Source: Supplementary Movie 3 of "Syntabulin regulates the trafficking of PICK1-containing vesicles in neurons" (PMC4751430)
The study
The authors ask how PICK1, a peripheral membrane protein involved in vesicle trafficking, is transported in cells, and what part syntabulin, a protein known to bind kinesin motors, plays in this. They film tagged proteins in COS7 cells, which are large and flat, and in cultured rat hippocampal neurons.

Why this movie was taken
It is the drug-treated half of a before/after pair on the same cells (the untreated recording is Supplementary Movie 2). COS7 cells were transfected with RFP-PICK1 (red) and GFP-syntabulin, full length (green), then treated with nocodazole (5 µg/ml), which disassembles microtubules, for 20 min before this recording. Single panel, two-colour live fluorescence imaging with a 60× objective, one frame every 2 s for about 2 min (59 frames). There is no clock or scale bar in the frames.

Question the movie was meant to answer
After nocodazole treatment, where are the red and green signals, and how, if at all, do they move over two minutes?

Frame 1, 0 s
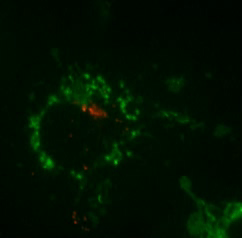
This COS7 cell carries two tagged partners of a transport system that normally runs on microtubules. PICK1 binds curved membranes through its BAR domain and cargo proteins through its PDZ domain, while syntabulin is described as a microtubule-associated adaptor that links cargo to the kinesin-1 motor KIF5B (PMC10287671), which walks mostly toward the cell periphery. Nocodazole has had 20 minutes to depolymerise the tracks, so the recording tests whether either protein still travels without them. Microtubules are unlabelled, so their loss is assumed, and some stable ones may survive.

Syntabulin sits in clumps and short curved pieces crowded around a large dark, round area, almost certainly the nucleus, with a few fainter patches further out. These could be mitochondria, clustered vesicles or remnants of microtubule-bound syntabulin; no marker decides it. PICK1 is concentrated against the nuclear edge in one compact mass with a small bright body beside it, plus a few small puncta around and apparently over the nucleus and a separate group farther out. The mass could be Golgi-side or recycling membranes, but in other COS7 cells PICK1 expressed alone was fairly uniform and overlapped little with a Golgi marker (PMC3635866), so its identity is open. The two proteins lie side by side but overlap little. A neighbouring cell shows syntabulin without detectable PICK1. One frame cannot reveal motion, nor whether the drug created this arrangement.

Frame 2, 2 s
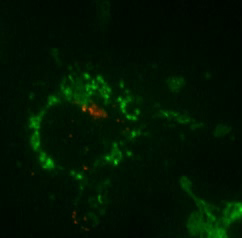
Neither protein makes a transport run in these 2 s, as expected if the tracks are gone. Kinesin-1 typically covers about 0.5–1 µm per second in cells, so a carried particle could have moved 1–2 µm. If this nucleus is a usual 15–20 µm across, that would be roughly a tenth of its width, an obvious step. Instead the syntabulin clumps around the nucleus and the arc beside them keep their shapes and spacing, and the PICK1 mass stays against the nuclear edge. The small PICK1 puncta, where free carriers would be expected, are found again in nearly the same places, with at most slight shifts and flickers in brightness that fit local jiggling or drift in and out of focus.

A single interval is weak evidence, because vesicles often pause for seconds even on intact microtubules, and large membrane clusters would barely move anyway.

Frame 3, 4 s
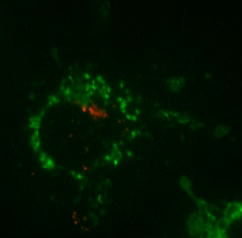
Both proteins still stay put, with no sustained run in either channel. The one detectable step is by a small PICK1 punctum between the main PICK1 mass and the syntabulin arc. It shifts by about its own width, perhaps 0.4 µm if the nucleus is 15–20 µm across. Its nearest PICK1 neighbours barely move, so this is not the whole cell drifting. A step that size in 2 s is less than kinesin would usually cover and is within reach of a small vesicle diffusing in crowded cytoplasm, though a brief pull by actin-based motors or a short run on a surviving microtubule could look the same.

The syntabulin clumps around the nucleus and the main PICK1 mass keep their outlines, as expected of large or anchored membranes. The moving punctum carries no obvious syntabulin, so nothing here suggests the two proteins are travelling together. Whether it keeps going the same way or wanders back will help separate transport from jiggling.

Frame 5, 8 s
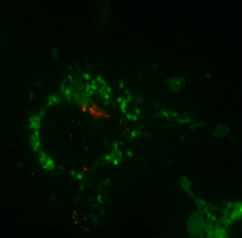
Four more seconds bring no fast transport, but the small PICK1 punctum in the gap between the main mass and the syntabulin arc keeps drifting toward the arc. It gains about 0.3–0.4 µm on the same assumed nuclear size, in the same direction as its earlier steps, so since 0 s it has covered roughly 0.8–1 µm. A continuously moving kinesin would carry cargo 2–4 µm in these four seconds alone, so this is slow; yet the consistent direction fits confined jiggling less well. A gentle actin pull, flow of the cytoplasm, a slow tug on a surviving microtubule or diffusion that happens to look directed are all possible. Its neighbours stay put, so the cell is not drifting.

The PICK1 mass is not completely rigid: its end facing the arc tapers and reaches slightly outward, with a small bright spot at its tip, while the rest keeps its place on the nuclear edge. This could be membrane shifting locally within the cluster, or a vesicle starting to separate, but no gap has opened. The syntabulin clumps keep their positions, and the PICK1 group farther out stays together. A faint punctum over the nucleus dims, probably by leaving focus.

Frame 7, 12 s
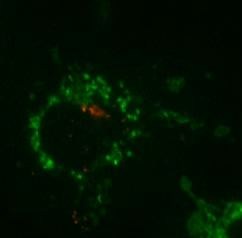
Transport remains local: one small PICK1 punctum keeps creeping toward the syntabulin arc, while nearly everything else holds its place. It shifts in the same direction in both 2 s steps, roughly 0.6–0.8 µm in total on the assumed nuclear size, and has now advanced about 1.3–1.8 µm since 0 s. That is well below usual kinesin speed, and the punctum just beyond stays put, so the cell as a whole is not drifting. Six steps in one direction are unlikely from free jiggling alone; a weak actin-based pull, local flow or slow movement on a surviving microtubule would fit better. The punctum looks stretched or double because it has caught up with a fainter, stationary PICK1 punctum that was already in its path, and it has not merged with the syntabulin.

The bright tip of the PICK1 mass stands out a little more across a thinner neck but does not advance, so no carrier has clearly left. A faint punctum over the nucleus brightens again in almost the same place, which fits vertical jiggling through focus. The syntabulin clumps keep their arrangement, as large or tethered membranes would.

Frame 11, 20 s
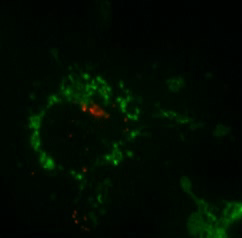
Long-range transport stays absent, but the small PICK1 punctum in the gap keeps creeping toward the syntabulin arc instead of wandering back. It gains roughly 0.4–0.6 µm over 8 s on the assumed nuclear size, in small steps that mostly point the same way. Repeated steps in one direction make pure random jiggling somewhat less likely, yet the pace, around 0.05–0.08 µm per second, is about tenfold below usual kinesin speed. Slow actin flow or a tether to a shifting membrane could probably produce such a creep, and biased-looking diffusion is still possible. Its stretched or double look at 12 s gives way to a rounder spot, so any second vesicle now overlaps it or has left focus.

The neighbouring punctum stays within a fraction of its width, so this is not whole-cell drift. The tip of the main PICK1 mass has not pinched off; it now sits slightly closer to the mass. The syntabulin clumps keep their arrangement and do not follow the moving PICK1.

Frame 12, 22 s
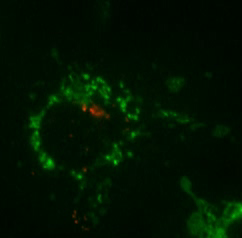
PICK1 carriers still only jostle locally. The small PICK1 punctum beside the end of the syntabulin arc, probably the one that has been creeping, shifts by roughly 0.3 µm on the assumed nuclear size and looks stretched again. That is faster than its recent average but still short of a kinesin run, and one step cannot separate a brief tug from diffusion. It lies close to the syntabulin without merging with it, and the arc does not move along.

The next PICK1 punctum becomes dimmer and smeared into a short streak, while its centre barely moves. It may have wobbled during the exposure, tilted partly out of focus, or be two small vesicles moving apart. Puncta over the nucleus keep their places, so the whole cell is not drifting.

The bright tip of the main PICK1 mass stands out slightly more but remains attached, and this is within its earlier back-and-forth. The syntabulin clumps keep their arrangement.

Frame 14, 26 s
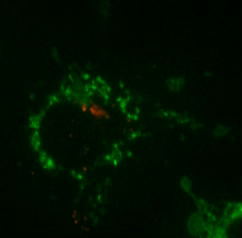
Two neighbouring PICK1 carriers now behave independently. The smeared streak near the end of the syntabulin arc opens into two small puncta, which fits two vesicles moving apart; the fainter one had already shown as a dim neighbour of the brighter one since 0 s, so this need not be one vesicle dividing. The faint one stays put while the brighter one moves outward by about 0.7–1 µm in 4 s, toward a small syntabulin patch, opening a gap of about 1.4–1.9 µm on the assumed nuclear size. This outpaces the earlier creep but is still slower than typical kinesin travel, so a brief pull by an actin motor, a short run on a surviving microtubule or diffusion could all explain it.

The punctum at the arc's end also edges outward, by about 0.3–0.5 µm in 4 s. The syntabulin arc does not move with it, and the small patch shifts by only about 0.2 µm. The tip of the main PICK1 mass remains attached, and a punctum over the nucleus becomes faint and diffuse, probably by leaving focus.

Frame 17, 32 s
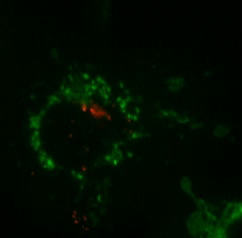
PICK1 carriers still make only short, separate moves. The outward punctum of the recently separated pair gains about 0.45–0.6 µm toward the small syntabulin patch, on the assumed nuclear size, in unequal steps of at most about 0.3 µm that partly run sideways. This wandering path is slower than a kinesin run; a weak actin-motor tug, intermittent pulls on a surviving microtubule or diffusion all remain possible. The patch does not move to meet it; if anything its brightest part edges outward by about 0.2 µm. The partner stays put and flickers in brightness, probably through focus.

The punctum at the arc's end has stopped. Its approach since 0 s covered about 2.5–3.4 µm at roughly 0.1 µm per second, slow but persistent, and it halts where it comes up beside syntabulin, as if it met a barrier or a tether.

The tip of the main PICK1 mass stretches outward by about 0.4–0.6 µm but remains attached, as a flexible or lightly pulled membrane might. A diffuse punctum over the nucleus sharpens again in place, supporting vertical jiggling through focus. The perinuclear syntabulin clumps keep their arrangement.

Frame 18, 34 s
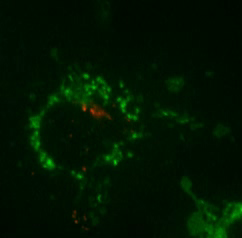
The outward PICK1 carrier keeps to small steps and does not start a run. Over these 2 s it gains only about 0.3–0.4 µm, on the assumed nuclear size, much like its previous step. It lies close to the small syntabulin patch, which barely shifts in this interval, so this is proximity without evidence of binding. Steps this small fit diffusion or intermittent weak pulls better than a motor walking steadily, although a motor meeting an obstacle would also be slow.

The punctum at the arc's end and those over the nucleus hold their places. PICK1 looks dimmer in most puncta and in the main mass at once, which suggests an exposure, focus or bleaching effect rather than PICK1 leaving membranes. The bright spot at the tip of the mass merges into a smooth taper without advancing, so still no vesicle has pinched off. The syntabulin clumps keep their arrangement.

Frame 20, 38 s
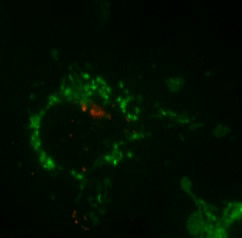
The outward PICK1 carrier beside the small syntabulin patch still creeps. It gains about 0.4 µm in 4 s on the assumed nuclear size, where kinesin would usually cover 2–4 µm. The patch is not fixed either: its brightest part has edged outward by about 0.5–0.7 µm since 20 s, the same general direction as the carrier but a much shorter distance. The two remain about 1 µm apart between their centres. Both could be caught in the same slow actin flow or cytoplasmic movement; a shared direction does not show that syntabulin is carrying PICK1, and coincidence is possible.

The main PICK1 mass changes shape more than it moves: its taper becomes a rounded spot on a dim neck, set back very slightly toward the mass. Membrane relaxing after a stretch could do this, as could a vesicle beginning to pinch off, but faint PICK1 signal still seems to bridge the neck. The punctum at the arc's end, the PICK1 group farther out and the perinuclear syntabulin clumps keep their places, so fast microtubule-style transport is still not evident in either protein.

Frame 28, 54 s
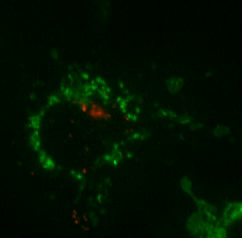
The outward PICK1 carrier has reversed, so its approach to the small syntabulin patch was a temporary excursion and not the start of outward transport. It moves back about 0.6–0.8 µm toward its former partner, on the assumed nuclear size: most of a first retreat between 42 and 46 s, a pause, then another step of about 0.4 µm by 54 s. The partner also edges toward it by about 0.3–0.4 µm, so the gap halves. The patch does not follow and drifts slightly farther outward, so carrier and patch were not lastingly bound. A back-and-forth path fits confined diffusion or vesicles on jostling membrane or actin, although short opposing motor pulls on a surviving microtubule could also do it.

The punctum at the arc's end slips back by about 0.3–0.4 µm, so its earlier creep has ended.

The dim neck of the main PICK1 mass fills in within about 6 s and the tip is a continuous taper again, so the possible pinching-off at 38 s was not completed; the membrane probably only flexed. The perinuclear syntabulin clumps and the PICK1 group farther out keep their arrangement over these 16 s.

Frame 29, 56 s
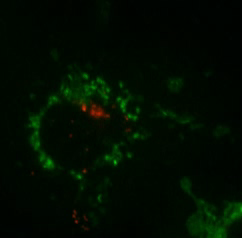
The two PICK1 carriers that separated at around 26 s have almost come back together, so their parting was reversible. The outward one continues its return, closing the gap by about 0.3–0.4 µm on the assumed nuclear size, until the two puncta nearly touch beside the small syntabulin patch. Two vesicles jiggling within the same confined region, or sharing a flexible membrane tether, could part and rejoin this way. A short reverse pull along a surviving microtubule remains possible. Touching at this resolution does not show fusion, and the syntabulin patch stays put.

PICK1 looks slightly brighter in this pair, the main mass and some other puncta at once, so a focus or exposure change is likelier than fresh recruitment. The tip of the main mass again shows a distinct spot but stays attached and does not advance. The punctum at the arc's end and the perinuclear syntabulin clumps hold their places, so neither protein shows long-range transport.

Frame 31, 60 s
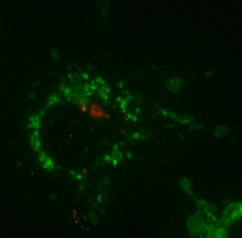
The rejoined pair of PICK1 carriers now moves inward, toward the nucleus and away from the small syntabulin patch. By 58 s the two spots have become one slanted streak, and by 60 s a single dim, round spot. Its centre has shifted about 1.2–1.7 µm on the assumed nuclear size, the larger part in the first step. That step, around 0.4–0.5 µm per second, approaches the lower end of usual motor speeds. A pull by dynein along a surviving microtubule would fit the inward direction; an actin-based tug or diffusion would also fit. The two vesicles may overlap, have fused, or one may have left focus, which would exaggerate the apparent shift.

The syntabulin patch and the PICK1 punctum at the arc's end stay put, so neither cell drift nor syntabulin carriage explains the move. The main PICK1 mass keeps its attached tip. PICK1 dims nearly everywhere at once, more consistent with an imaging change or bleaching than release from membranes.

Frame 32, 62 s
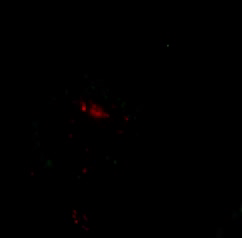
The near-total loss of syntabulin signal is almost certainly a missed or very weak GFP exposure, not a response of the protein. It fades within 2 s in both cells at once, while PICK1 stays visible, and faint traces persist where the brightest perinuclear clumps were. No cellular release or degradation would be this fast and uniform, so this frame cannot show whether syntabulin moved.

PICK1 can still be followed. The rejoined carrier continues inward by roughly 0.5–0.7 µm on the assumed nuclear size and stretches along its direction of travel. Three inward steps in a row make a brief dynein pull on a surviving microtubule somewhat more plausible, though an actin tug or diffusion remains possible. The stretching could be motion during exposure or two vesicles side by side, which weakens the idea that they fused.

The punctum at the arc's end, those over the nucleus and the group farther out hold their places, and the main mass keeps its attached taper.

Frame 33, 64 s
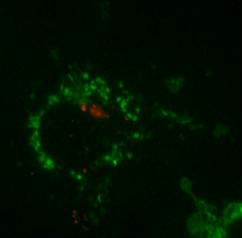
Syntabulin returns within one frame, in both cells and in the same perinuclear clumps, arc and outlying patches as before. This confirms that its disappearance at 62 s was a missed or very weak exposure: protein that had really left these membranes could hardly rebuild the same pattern in 2 s. The clumps therefore held their places through the blank, as large or tethered organelles would.

The rejoined PICK1 carrier slows but does not turn back. It shifts inward by about 0.2–0.3 µm on the assumed nuclear size, after 0.5–0.6 µm in the previous step, so it has now moved inward in four consecutive steps, some 2–2.5 µm since 56 s. That persistence makes a slow or interrupted pull, for example by dynein on a surviving microtubule or by actin, more likely than free jiggling, though a single vesicle track cannot prove it. Its fainter signal does not show fusion or separation, because other PICK1 puncta also look dimmer. The punctum at the arc's end, those over the nucleus and the main mass with its attached taper stay put.

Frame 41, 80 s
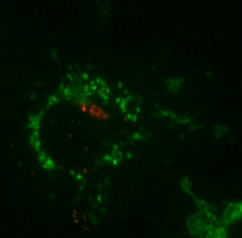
PICK1's most mobile carrier completes a slow, sustained inward run. From 64 to 72 s it gains another 1.7–2.3 µm on the assumed nuclear size, so since 56 s it has travelled about 3.5–4.9 µm toward and apparently over the nuclear edge without reversing, at an average near 0.2–0.3 µm per second. By 66 s the rejoined pair stretches, and by 70–72 s it has parted into two faint spots 2–3 µm apart: one leads the inward move and the other stays behind near the gap. Their parting argues against fusion. Both then hold their places to 80 s. A dynein pull on a surviving microtubule would explain the direction and the stop; actin-driven movement or flow could too, since neither track is labelled. No syntabulin is visible on the moving spot.

The main PICK1 mass changes shape in place: by 72 s its pointed taper has drawn into a blunt, broader end, which persists with no vesicle release. Membrane tension relaxing could do this. The punctum at the arc's end becomes elongated, perhaps by rotating or resolving into two vesicles, but shifts only about 0.3 µm. Syntabulin's perinuclear clumps hold their arrangement; its outlying patches change outline slightly without travelling.

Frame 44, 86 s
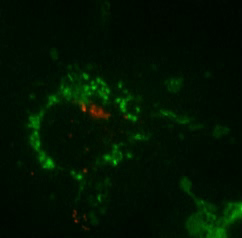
The PICK1 carrier at the end of the syntabulin arc reorients instead of travelling. Its long axis lies across the arc's end at 80 s, is slanted by 84 s and points toward the arc by 86 s, while its centre shifts by about 0.4–0.5 µm on the assumed nuclear size. An elongated vesicle or short tubule pivoting on a tether would do this, as would two vesicles shifting around each other. One end now touches the syntabulin, but the arc does not respond, so contact is not evidence of binding.

The blunt end of the main PICK1 mass draws out again by roughly 0.2–0.3 µm without releasing anything, so the retraction at 72 s was another reversible flexing of attached membrane. The carrier that ran inward stays where it stopped, as does the vesicle it left behind; both are faint.

Puncta over the nucleus, the PICK1 group farther out and the perinuclear syntabulin clumps hold their places. The small outlying syntabulin patch lengthens slightly and its brightest part edges outward by about 0.3–0.4 µm, a local creep far slower than kinesin transport.

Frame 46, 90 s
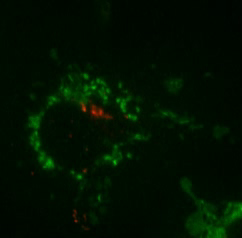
The main PICK1 mass pushes its attached tip outward again, so the blunt end seen at 72 s was a temporary retraction. The end narrows into a pointed taper and gains about 0.4–0.6 µm over 4 s on the assumed nuclear size, while the body of the mass stays against the nuclear edge. A flexible membrane drawn out by a weak actin pull, or a short tubule forming, could do this; the isolated BAR domain of PICK1 pulls tubules from artificial membranes (PMC3635866), but its role here is a guess. No carrier separates. Several bright subregions stand out within the mass by 90 s, probably because of sharper focus or exposure, though PICK1 clustering on separate membranes would look similar.

The punctum at the arc's end stops pivoting and keeps its contact with syntabulin, as a tethered or wedged vesicle might. Syntabulin's clumps and outlying patches keep their arrangement, so neither protein shows long-range transport in this interval.

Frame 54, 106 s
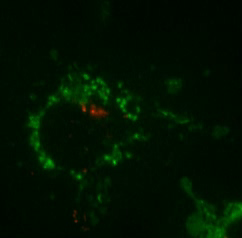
The main PICK1 mass pulls its outward tip back in again, so the extension at 90 s was one more reversible excursion and not a carrier leaving. The taper persists until about 98 s, then shortens, and by 102–104 s the end is blunt. It has lost about 1–1.4 µm on the assumed nuclear size, while the body stays against the nuclear edge and nothing separates. Alternating extension and retraction suggests attached membrane flexing under its own tension against weak pulls, perhaps from actin.

PICK1 all but vanishes for a single frame at 94 s and returns at 96 s in the same mass and outlying group while syntabulin is unaffected; protein could not leave and rebuild the pattern that fast, so this is a missed or weak RFP exposure. PICK1 is about a quarter dimmer afterwards, mainly in place, through bleaching or focus.

The punctum at the arc's end turns flatter without leaving its place, so a loose tether still fits. The faint PICK1 spot that brightens at 100 s lies where the inward-running carrier stopped at 72 s, and so is most simply the same vesicle resting there; the one it left behind is no longer seen after 92 s. Puncta over the nucleus fade in place. Syntabulin's clumps hold their arrangement, and the small outlying patch slips back inward by about half a micrometre, so neither protein makes a long-range run here.

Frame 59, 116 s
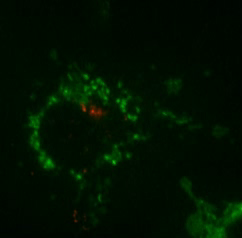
PICK1 membranes keep flexing and pivoting in place as the recording ends. The carrier at the end of the syntabulin arc turns again: it lies flat at 106 s, slants steeply by 108 s and stands nearly upright by 116 s, while its centre shifts by about half a micrometre at most on the assumed nuclear size. This repeated turning supports a loosely tethered elongated vesicle or tubule, or two vesicles circling each other. The arc does not follow.

The main PICK1 mass, briefly pointed again by 108 s, loses its distinct tip and looks more ragged by 114 s without releasing a carrier. Reshaping membrane or slight defocus could explain this. The faint spot where the inward run ended barely moves, and syntabulin's clumps hold their arrangement.

Over two minutes most PICK1 stayed put. The exceptions are one slow approach to the syntabulin arc (0–28 s), one out-and-back excursion (24–54 s) and one inward run of about 3.5–5 µm (56–72 s); syntabulin showed only sub-micrometre to roughly one-micrometre local shifts. That fits heavily reduced but not abolished transport, with a few surviving microtubules or actin as possible sources of the remaining movement; attributing the reduction to nocodazole needs the untreated recording of the same cells.

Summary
Syntabulin couples cargo to kinesin-1 (PMC10287671), and PICK1 binds curved membranes, so running carriers would normally need microtubule tracks. In this nocodazole-treated COS7 cell, fast transport is absent, but movement is not zero. Syntabulin's perinuclear clumps and arc keep their arrangement from 0 to 116 s. Most PICK1 stays in a compact mass at the nuclear edge, whose attached tip flexes (blunt at 72 s, extended at 90 s, blunt again by 102–104 s) without visibly releasing a vesicle. One PICK1 carrier approaches the syntabulin arc slowly from 0 to 28 s (about 2.5–3.4 µm, 0.1 µm per second), stops there and later pivots. Another moves out toward a small syntabulin patch by 38 s, returns to its partner by 56 s, and the pair then runs inward until 72 s (about 3.5–5 µm, 0.2–0.3 µm per second), leaving one vesicle behind before the other stops. Syntabulin's blank at 62 s and PICK1's at 94 s are single missed exposures. Weak actin pulls, flow or motors on surviving microtubules could drive the remaining moves; sizes assume a 15–20 µm nucleus.

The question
Syntabulin surrounds the nucleus in clumps, with outlying patches. PICK1 lies mainly in one mass at the nuclear edge, with scattered puncta and a separate outlying group; the two overlap little. Most of both stays put for two minutes, as the 0, 20, 38, 64 and 116 s frames show. The exceptions are the few slow PICK1 moves above, membrane flexing, and local syntabulin shifts of up to about 1.5 µm. The untreated recording of the same cells (Supplementary Movie 2) supplies the comparison: PICK1 puncta there are scattered through a broad diffuse area, one covers about 3.5–5 µm in 6 s along a faint syntabulin filament, and the typical largest move in 10 s is roughly two to three times greater than here. Syntabulin's long radial filaments are mostly gone after treatment. The pair therefore supports a drug effect on position and movement, within one field of cells and without a microtubule label or repeat cells.

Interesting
First, one PICK1 carrier still makes a steady inward run (56–72 s) after 20 minutes of nocodazole. The movement is clear in the track; the cause is a guess: dynein on a few resistant microtubules, or actin. In a different cell, PICK1 puncta continue moving after cytochalasin D (Supplementary Movie 5), which leaves microtubules as a plausible track. Tubulin imaging during the run, and nocodazole combined with cytochalasin, would separate these.

Second, the small syntabulin patch creeps outward by about 0.7–0.9 µm between 20 and 58 s, starting as a PICK1 carrier heads toward it, goes on to about 1.2–1.6 µm by 94 s after that carrier has left, then slips partly back. The movement is measured, but a link between the two membranes is doubtful because they separate. Faster imaging with an organelle marker, and a syntabulin mutant that cannot bind PICK1, would test it.

Third, PICK1 is more compact after treatment than before, although nocodazole scatters Golgi and trans-Golgi membranes in other cells (PMC4061085), and PICK1 expressed alone in COS7 overlapped little with a Golgi marker (PMC3635866). Loss of outward transport could gather PICK1 membranes near the nucleus, or this compartment may not be Golgi. The compaction is fairly sure in this one cell; the interpretation is not. Golgi and recycling-endosome markers through the drug treatment would tell.

